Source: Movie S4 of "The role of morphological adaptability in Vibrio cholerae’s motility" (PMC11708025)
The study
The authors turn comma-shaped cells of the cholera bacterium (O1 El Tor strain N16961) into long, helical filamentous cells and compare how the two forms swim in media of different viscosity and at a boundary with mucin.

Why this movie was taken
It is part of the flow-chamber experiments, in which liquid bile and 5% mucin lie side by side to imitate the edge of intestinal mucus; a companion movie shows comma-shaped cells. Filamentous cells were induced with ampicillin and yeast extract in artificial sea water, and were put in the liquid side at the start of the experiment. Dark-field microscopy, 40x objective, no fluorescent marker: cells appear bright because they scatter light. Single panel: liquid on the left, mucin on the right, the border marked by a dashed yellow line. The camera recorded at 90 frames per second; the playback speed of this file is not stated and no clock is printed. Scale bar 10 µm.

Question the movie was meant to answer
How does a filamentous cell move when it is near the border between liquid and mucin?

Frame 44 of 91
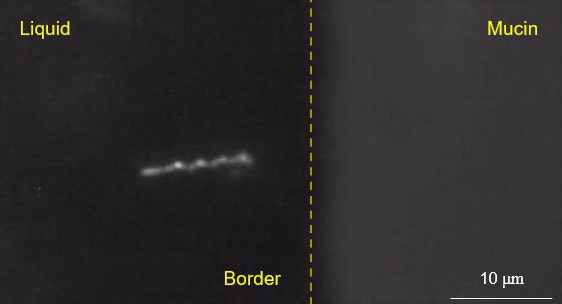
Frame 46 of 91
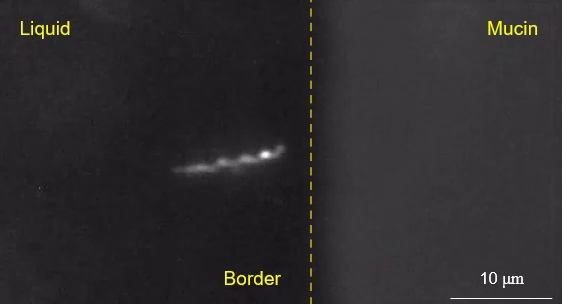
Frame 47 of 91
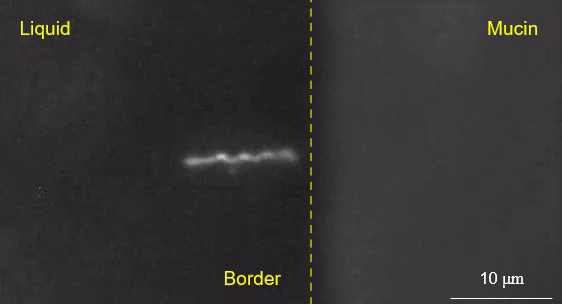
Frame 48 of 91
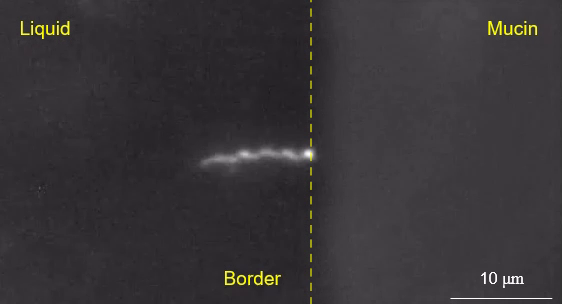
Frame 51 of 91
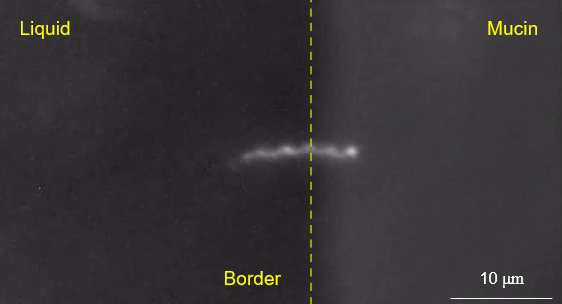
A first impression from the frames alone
Forward swimming looks like a nearly slip-free screw in both liquid and mucin, while backward swimming does not. Seen: from frames 44 to 48 the crests occupy one repeating set of positions in the surroundings, about 2.2 µm apart, while the body slides through them by unequal steps (about 1.2-1.8 µm). The notes follow the same lattice across the border and again after frame 79. In the retreats at 28-38 and 66-78, crests instead stay on the body for several frames and then jump. Knowledge: a gel can force a helix to advance one pitch per turn, but a viscous liquid normally lets it slip. A rigid swimmer that only reversed its motor should also retrace the same roll per advance. Inference: either roll and thrust happen to match the pitch in both media, or the flagellum works differently when pushing and pulling (shape, angle or wrapping), or hidden whole turns mislead. If the flagellum is left-handed and turns counterclockwise to push, a true forward screw would predict a right-handed body helix.

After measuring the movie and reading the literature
Cholera filament screws rightward cleanly, slips when reversing
In one long, helical cholera cell, all 47 measured steps toward mucin fitted a screw that turns about once per thread length, while in 21 of 22 steps back the other way it did not, needing about 1.4 turns to cover the same distance.

A helical cell that rolls as it swims can behave like a screw in wood, moving one thread length per turn, or like a propeller that slips. The first reader suspected the first for rightward and not leftward swimming. In this one cell the pixels agree. The cause is untested: no flagellum is visible, the frame interval is unknown, and no second reversing cell could be measured.

I straightened the filament in every frame and measured helix phase from brightness and from sideways displacement; they agree within about 1 px of a 22 px (2.18 µm) pitch. In 47 of 47 rightward steps the crests kept their places in the surroundings within 3.3 px; in leftward steps, 1 of 22 did. The cell turned 0.95 times per pitch moving right (CI 0.88-1.02; liquid 0.91, mucin 1.02, overlapping intervals) and 1.44 times moving left (1.31-1.62). By run, five advances gave 0.95-0.99 pitch per turn and three retreats 0.69-0.74 (exact p=0.018). The crests that seemed fixed on the body during retreats are a strobe effect of near one-turn steps.

Two rivals matter. Hidden whole turns are disfavoured because unequal steps give the same slope locally and in total. A steady rightward flow of 2.6 px per frame would explain much of the difference. It fits worse than two ratios (AIC 88.6 against 51.0), but that test assumes equal intervals. The neighbouring body mostly moves left, including in the observed part of each retreat, though it moves slightly right around frames 37-42 and is out of focus. Flow is therefore unlikely, not excluded.

A rigid swimmer at low Reynolds number should keep its roll per advance on reversal. The likeliest explanation is a flagellar apparatus that does not simply reverse: a flagellum that bends or wraps, as documented in H. suis, or several flagella. The source paper's Fig 1B shows two flagella on the side of a filament, so 'one polar flagellum' is not safe. Near-unity advance may be a coincidence of thrust and pitch, since it holds in liquid. In Movie S2 another filament advances about 0.5-0.6 pitch per turn, so lack of slip is not general.

The source text and all four main figures do not report roll per advance or direction; supplementary images could not be displayed. Searches found related push/pull asymmetries, not this.

Deciding test: full-rate recordings of several reversing filaments with labelled flagella and tracer beads. Equal turns per pitch both ways, or tracer drift of the needed size, would refute it.

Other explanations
(1) Bulk flow, about 15%. The strongest rival. One ratio (1.21) plus a uniform rightward drift of 2.6 px/frame explains much of the difference, but fits worse than two ratios (AIC 88.6 against 51.0; worse by 32-42 with any retreat left out). That test assumes equal frame intervals and independent steps. Leftward or zero drift fits far worse (AIC 164). The neighbouring body does not show such drift: -1.3, -0.8, -2.0 and -1.3 px/frame in frames 1-12, 53-66, 67-76, 77-90, and x falls from 255 to 245 over frames 18-23 and from 239 to 235 over 33-37, i.e. leftward in the observed part of all three retreats. Against me: it moves right at +0.5 px/frame over 33-42 as the filament turns, it is out of focus, and it may swim. Two background patches gave no steady drift but are nearly featureless.

(2) Hidden whole turns, about 10%. Unequal steps give local slopes of -0.95 and -1.45 with near-zero intercepts; an extra turn would have to occur in every interval whatever its length. Intervals are unknown.

(3) Non-Newtonian or direction-dependent medium, about 15%; mucin may have diffused into the liquid side.

(4) Artefact (fixed pattern, codec, position error), under 5%: brightness and position agree, and retreats show no lattice.

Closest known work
Nearest opened: PMC6158295 (passages): H. suis, a helical cell; speed and body roll measured together, with extended and wrapped bundles; wrapping follows motor reversal. Same: flagellar configuration changes at reversal. Different: bipolar tufts; the passages read give no comparison of roll per advance by direction. Left as new: the direction-dependent roll per advance in one filamentous V. cholerae cell, and its near-unity value in one direction.

PMC11708025 (source, opened): same movie; no roll per advance.
PMC8478464 (passages): V. cholerae comma cells, forward and backward runs in 3D in buffer and mucin; no roll in passages read.
PMC7434897 (passages): Leptospira at a liquid-gel border, back-and-forth; word searches for slip found nothing.
PMC13554207 (passages): curved V. cholerae in hydrogels; no roll in passages read.
PMC7834020 (abstract only): H. pylori faster with CCW than CW rotation, so push/pull speed asymmetry is known.
PMC5711944 (abstract only): push, pull and wrapped modes.
Spirochete no-slip work and H. pylori body-rotation work are remembered, not found here. Searches covered titles and abstracts of open papers only.

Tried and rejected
Fixed-pattern or codec lattice: rejected. Hidden turns: disfavoured. Uniform drift: fits worse and has the wrong sign in the neighbour, but not excluded. My first drift comparison allowed a free phase offset and was replaced by a check. Gel-only 'nut': rejected for rightward runs, same ratio in liquid and mucin. 'No rotation in retreats': rejected, near one-turn strobe. Rates in Hz: dropped, no clock. S1 replication: aliased or unreadable.

